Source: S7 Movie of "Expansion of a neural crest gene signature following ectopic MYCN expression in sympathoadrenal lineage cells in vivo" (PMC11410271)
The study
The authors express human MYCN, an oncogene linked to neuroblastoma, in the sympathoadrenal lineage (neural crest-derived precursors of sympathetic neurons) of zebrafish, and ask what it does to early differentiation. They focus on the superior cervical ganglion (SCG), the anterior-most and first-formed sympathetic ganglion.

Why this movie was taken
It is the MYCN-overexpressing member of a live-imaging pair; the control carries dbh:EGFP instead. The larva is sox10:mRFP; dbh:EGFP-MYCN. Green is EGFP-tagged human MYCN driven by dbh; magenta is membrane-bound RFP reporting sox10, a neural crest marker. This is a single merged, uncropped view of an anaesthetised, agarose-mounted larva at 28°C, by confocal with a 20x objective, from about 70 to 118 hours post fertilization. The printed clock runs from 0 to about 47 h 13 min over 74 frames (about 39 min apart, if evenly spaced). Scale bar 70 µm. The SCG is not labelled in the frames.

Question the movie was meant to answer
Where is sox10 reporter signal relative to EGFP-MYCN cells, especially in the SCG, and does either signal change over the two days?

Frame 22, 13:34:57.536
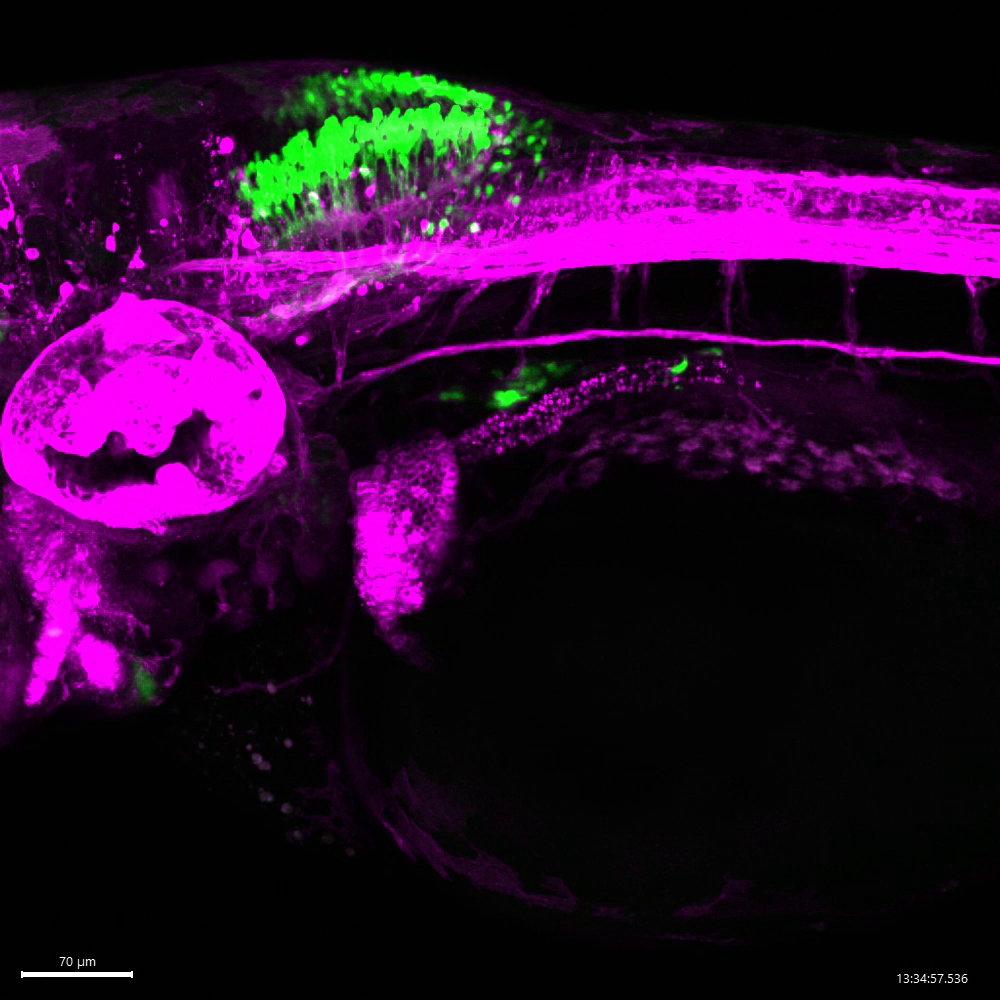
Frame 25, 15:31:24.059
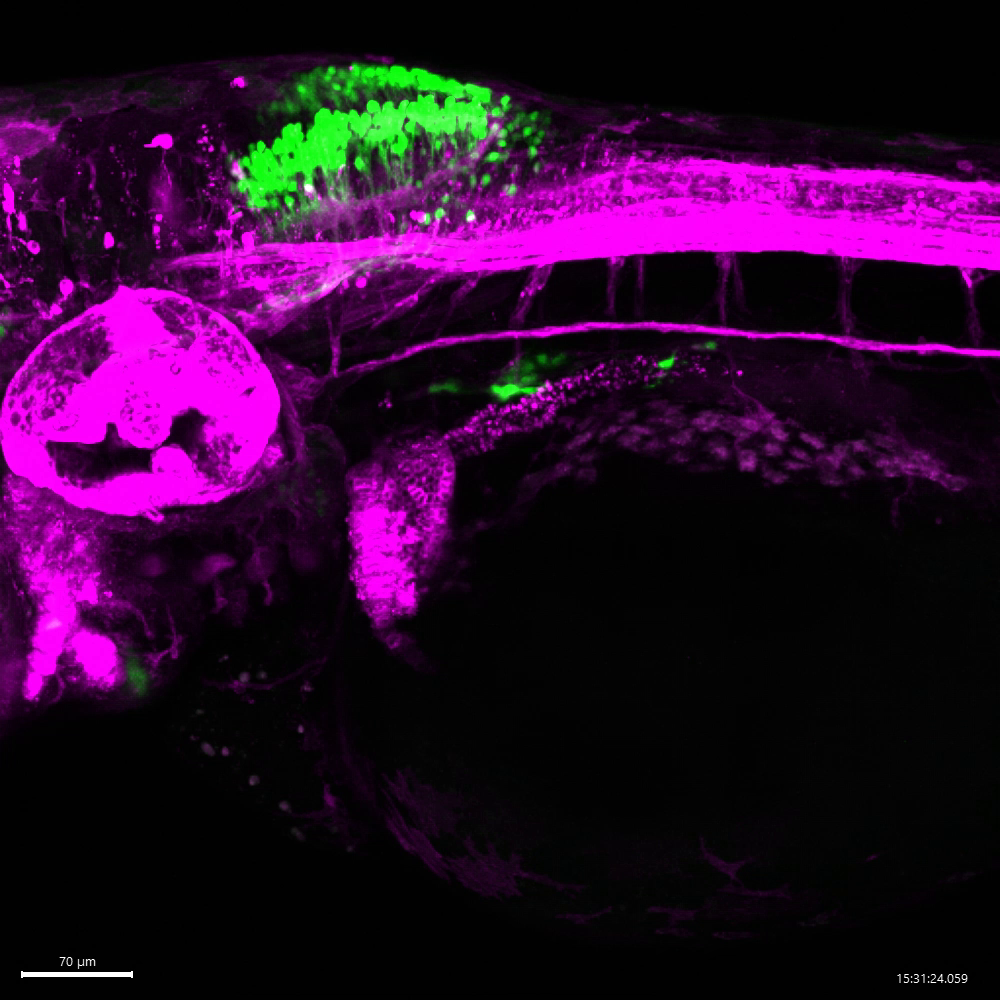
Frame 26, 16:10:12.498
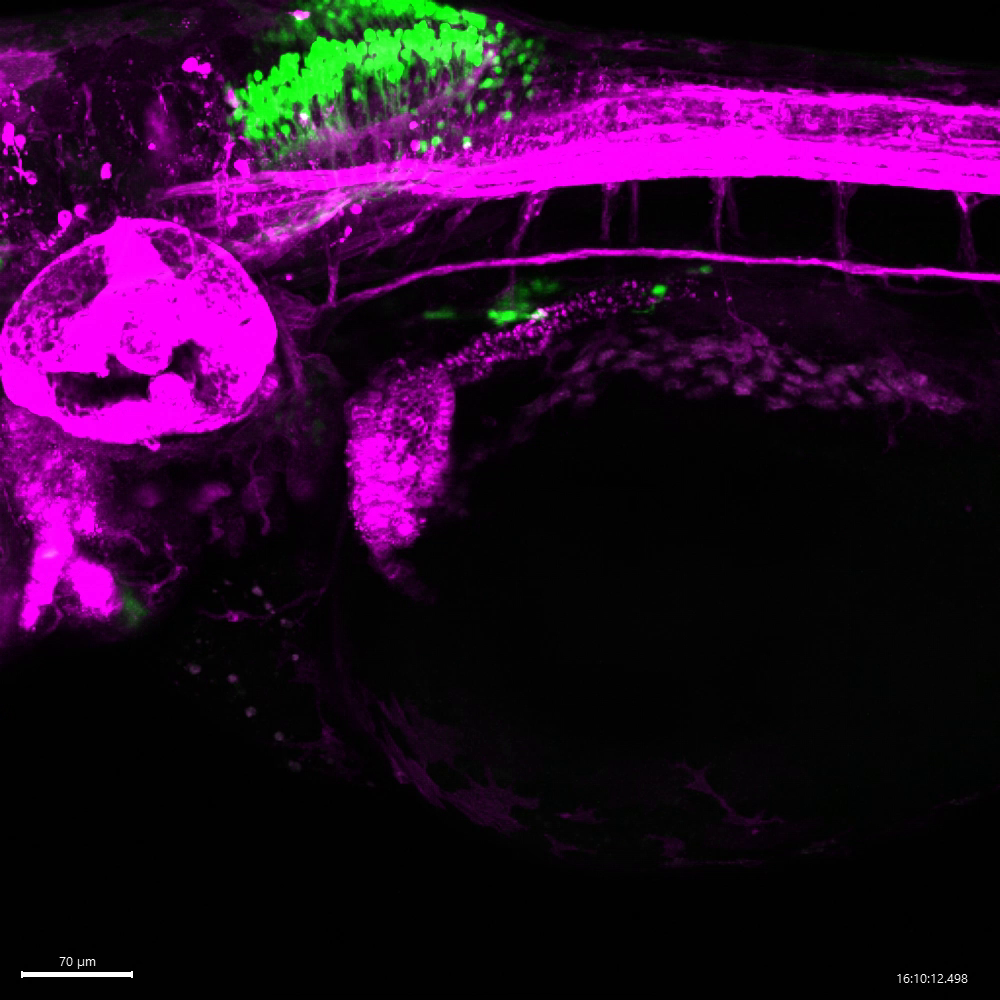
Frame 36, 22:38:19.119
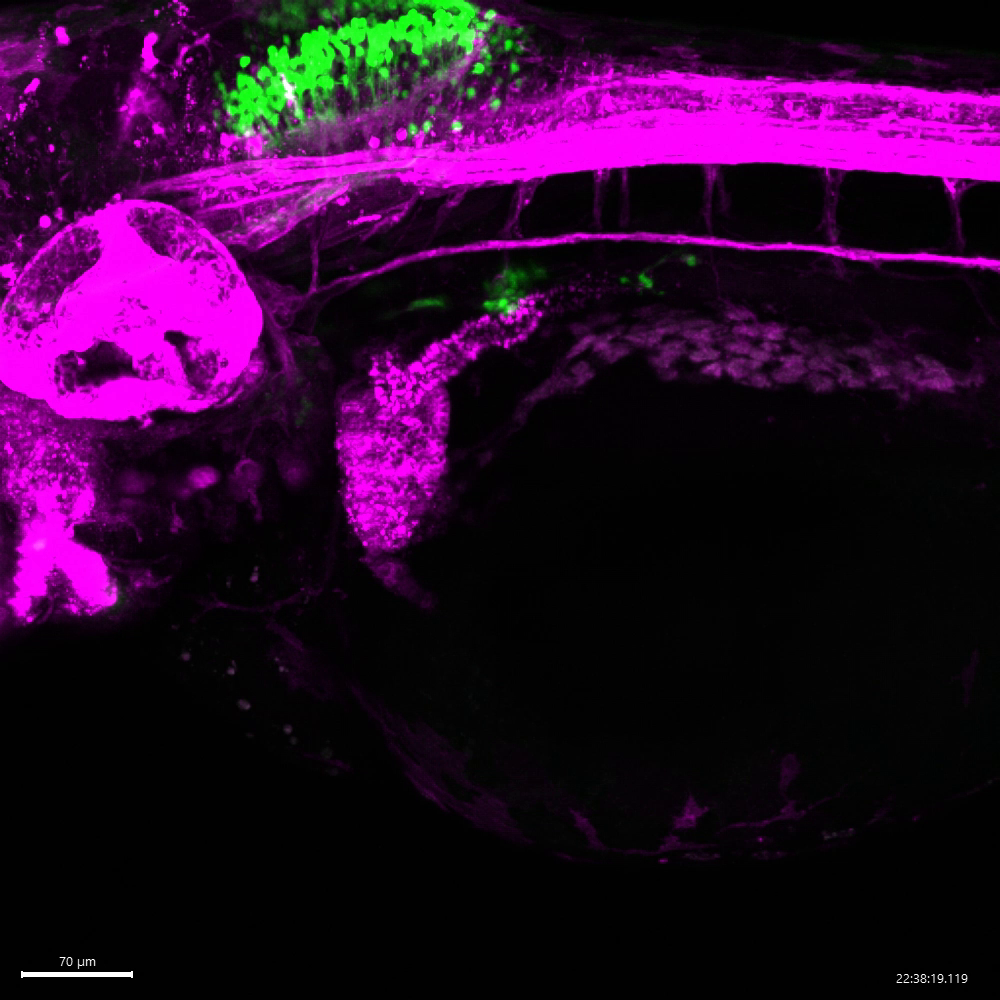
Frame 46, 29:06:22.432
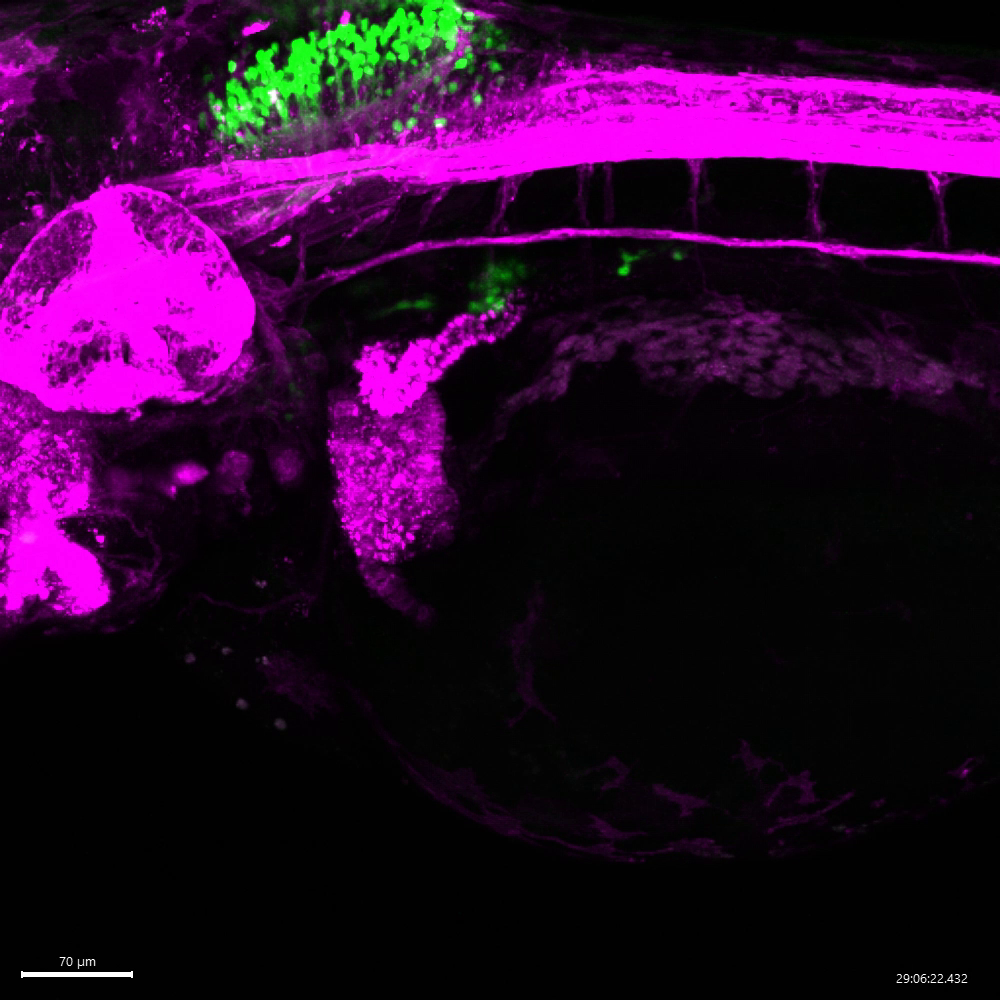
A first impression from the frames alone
The EGFP-MYCN group separates into a thin front spindle and a rear multicellular mass, possibly two different sympathoadrenal fates. Seen: one elongated strand becomes a small front patch and a larger rear cluster by about 12–14 h. The gap persists. The front part stays thin and aligned with the body axis, while the rear part resolves into rounded bodies stacked upright beside the tubule. Known: zebrafish sympathetic neurons and chromaffin cells arise close together, and dbh-positive chromaffin cells come to lie with interrenal tissue near the pronephros. Inference: the front part could be neuronal and the rear mass could include chromaffin cells, or the reverse. If so, a single SCG measurement would mix two lineages. The control also forms a front group, so this may be normal segregation.

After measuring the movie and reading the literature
Sympathetic cells form two groups without the oncogene
In two filmed zebrafish larvae, one with the cancer gene and one without, developing sympathetic cells end up as a small front group and an upright rear clump, but nothing in the movies shows that the two groups are different cell types.

The proposed difference in fate could not be tested: these two larvae carry no neuronal or chromaffin marker, and the movies are projections. What can be tested is the change of shape, and that is real in 2 of 2 live larvae, one per genotype.

In the MYCN larva, with drift removed, a bright streak lies along the body axis at frame 4 (61 x 15 um). A front piece breaks off at frame 13, rejoins at 15, and is separate in 13 of 13 sampled frames from 17 onward, about ten hours in. The gap varies from 7 to 26 um, shrinks to 11-13 um late, and carries a faint bridge at the end. The front stays thin and axial but lengthens to 41-46 um and then breaks into two pieces. The rear turns from about 23 to nearly 60 degrees.

The rear mass is not simply the back of that strand. A dim upper row is present from frame 1 and joins it. In 9 of 9 frames from 25 to 74 the upper half is blurrier than the lower, so the mass spans depths. Whether the deep cells are midline or contralateral cannot be decided.

The control reaches a similar arrangement: its front cell is separate in 14 of 14 sampled frames from 11 to 58, and the rear mass becomes upright. It is not identical. It begins as four patches that merge by frame 8, a small cell sits in its gap, its front group is tilted, and its rear area does not rise steadily. Example fixed larvae of both genotypes also go from rows to more upright clusters. MYCN is therefore not required, but one larva per genotype cannot exclude an effect on timing or shape.

For two fates: chromaffin cells are reported beside interrenal tissue near somites 3-4, within the published SCG range, and 1 MYCN section has a ventral EGFP zone with little elavl3. Against: that convergence is reported complete by 3 dpf, and the section suggests a dorsal/ventral, not a front/rear, difference. The phox2bb and dbh stains do not separate the lineages.

The nearest paper opened, PMC3675015, describes SCG aggregates that form two ganglia by about 4 dpf, possibly left and right. What is left as new is only the live front/rear course. The source pictures both groups in Fig 3 without comment. In the authors' cropped MYCN movies the front group is cut by the box edge in several frames; the effect on published counts is unknown.

Decisive test: elavl3, th and pnmt with an interrenal marker at 75, 85 and 100 hpf, scored in 3D by group and side.

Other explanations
1. Two fates, front neuronal and rear partly chromaffin (about 30%; compatible with the above). Tests needed: neuronal and chromaffin markers with an interrenal marker, by group; none can be run here. For: dbh+ chromaffin cells lie with interrenal tissue near somites 3-4, inside the somite 1-4 range of the SCG; a ventral EGFP zone with little elavl3 in 1 MYCN section. Against: chromaffin convergence is complete by 3 dpf in wild type, when this movie starts; the section is one thin plane with strong green, and shows dorsal/ventral rather than front/rear difference.
2. Left and right ganglia in projection (about 30% that the upper rear includes contralateral cells; about 10% that it explains the front/rear gap). Test needed: z-stack; not available. For: upper half blurrier in 9 of 9 frames. Against for the gap: in the MYCN larva the front piece leaves a continuous lower strand in registered frames.
3. MYCN causes the split (about 5%): the control also has it, but 1 versus 1 larva.
4. Drift, focus or bleaching (under 5% for the split): registered, relative thresholds, seen in a second larva. Late narrowing of the gap and rise in area may partly be display or signal loss.

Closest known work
PMC3675015 (opened), nearest: wild-type SCG between somites 1 and 4, seen as several small aggregates that grow to about 4 dpf, 'ultimately forming two separate ganglia in an hourglass shape'. Same: region, ages, regrouping of aggregates. Differs: fixed in situ; the two may be left and right; treated as neuronal. What is left as new: only the live front/rear time course in 2 larvae.
PMC4172588 (opened): dbh+ chromaffin cells meet interrenal cells from 36 hpf, convergence complete by 3 dpf; fixed ventral views, no SCG split.
PMC4900799 (opened): dbh:EGFP and MYCN fish; SCG counted as one unit at 6 dpf; interrenal TH+ Hu+ neuroblasts versus TH+ Hu- chromaffin cells in older fish.
PMC5093987 (opened): review; SCG neurons at 2 dpf, chromaffin tissue near the anterior pronephros. An et al. 2002, cited there, not read.

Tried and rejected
MYCN-specific splitting: not supported, control also has it. Stage jump as cause: rejected, registered, and the split precedes frame 26. My own earlier claim that both larvae start from a common streak: withdrawn, the control starts as four patches. sox10 RFP as a fate readout: not usable; the lower rear RFP in a check is contaminated by the bright granular tubule, and coloc yellow is in both groups. Control x-kymograph: unusable because bright ventral cells fill the projection. Frame 19 in a check: ignored, the automatic cut missed the front group.

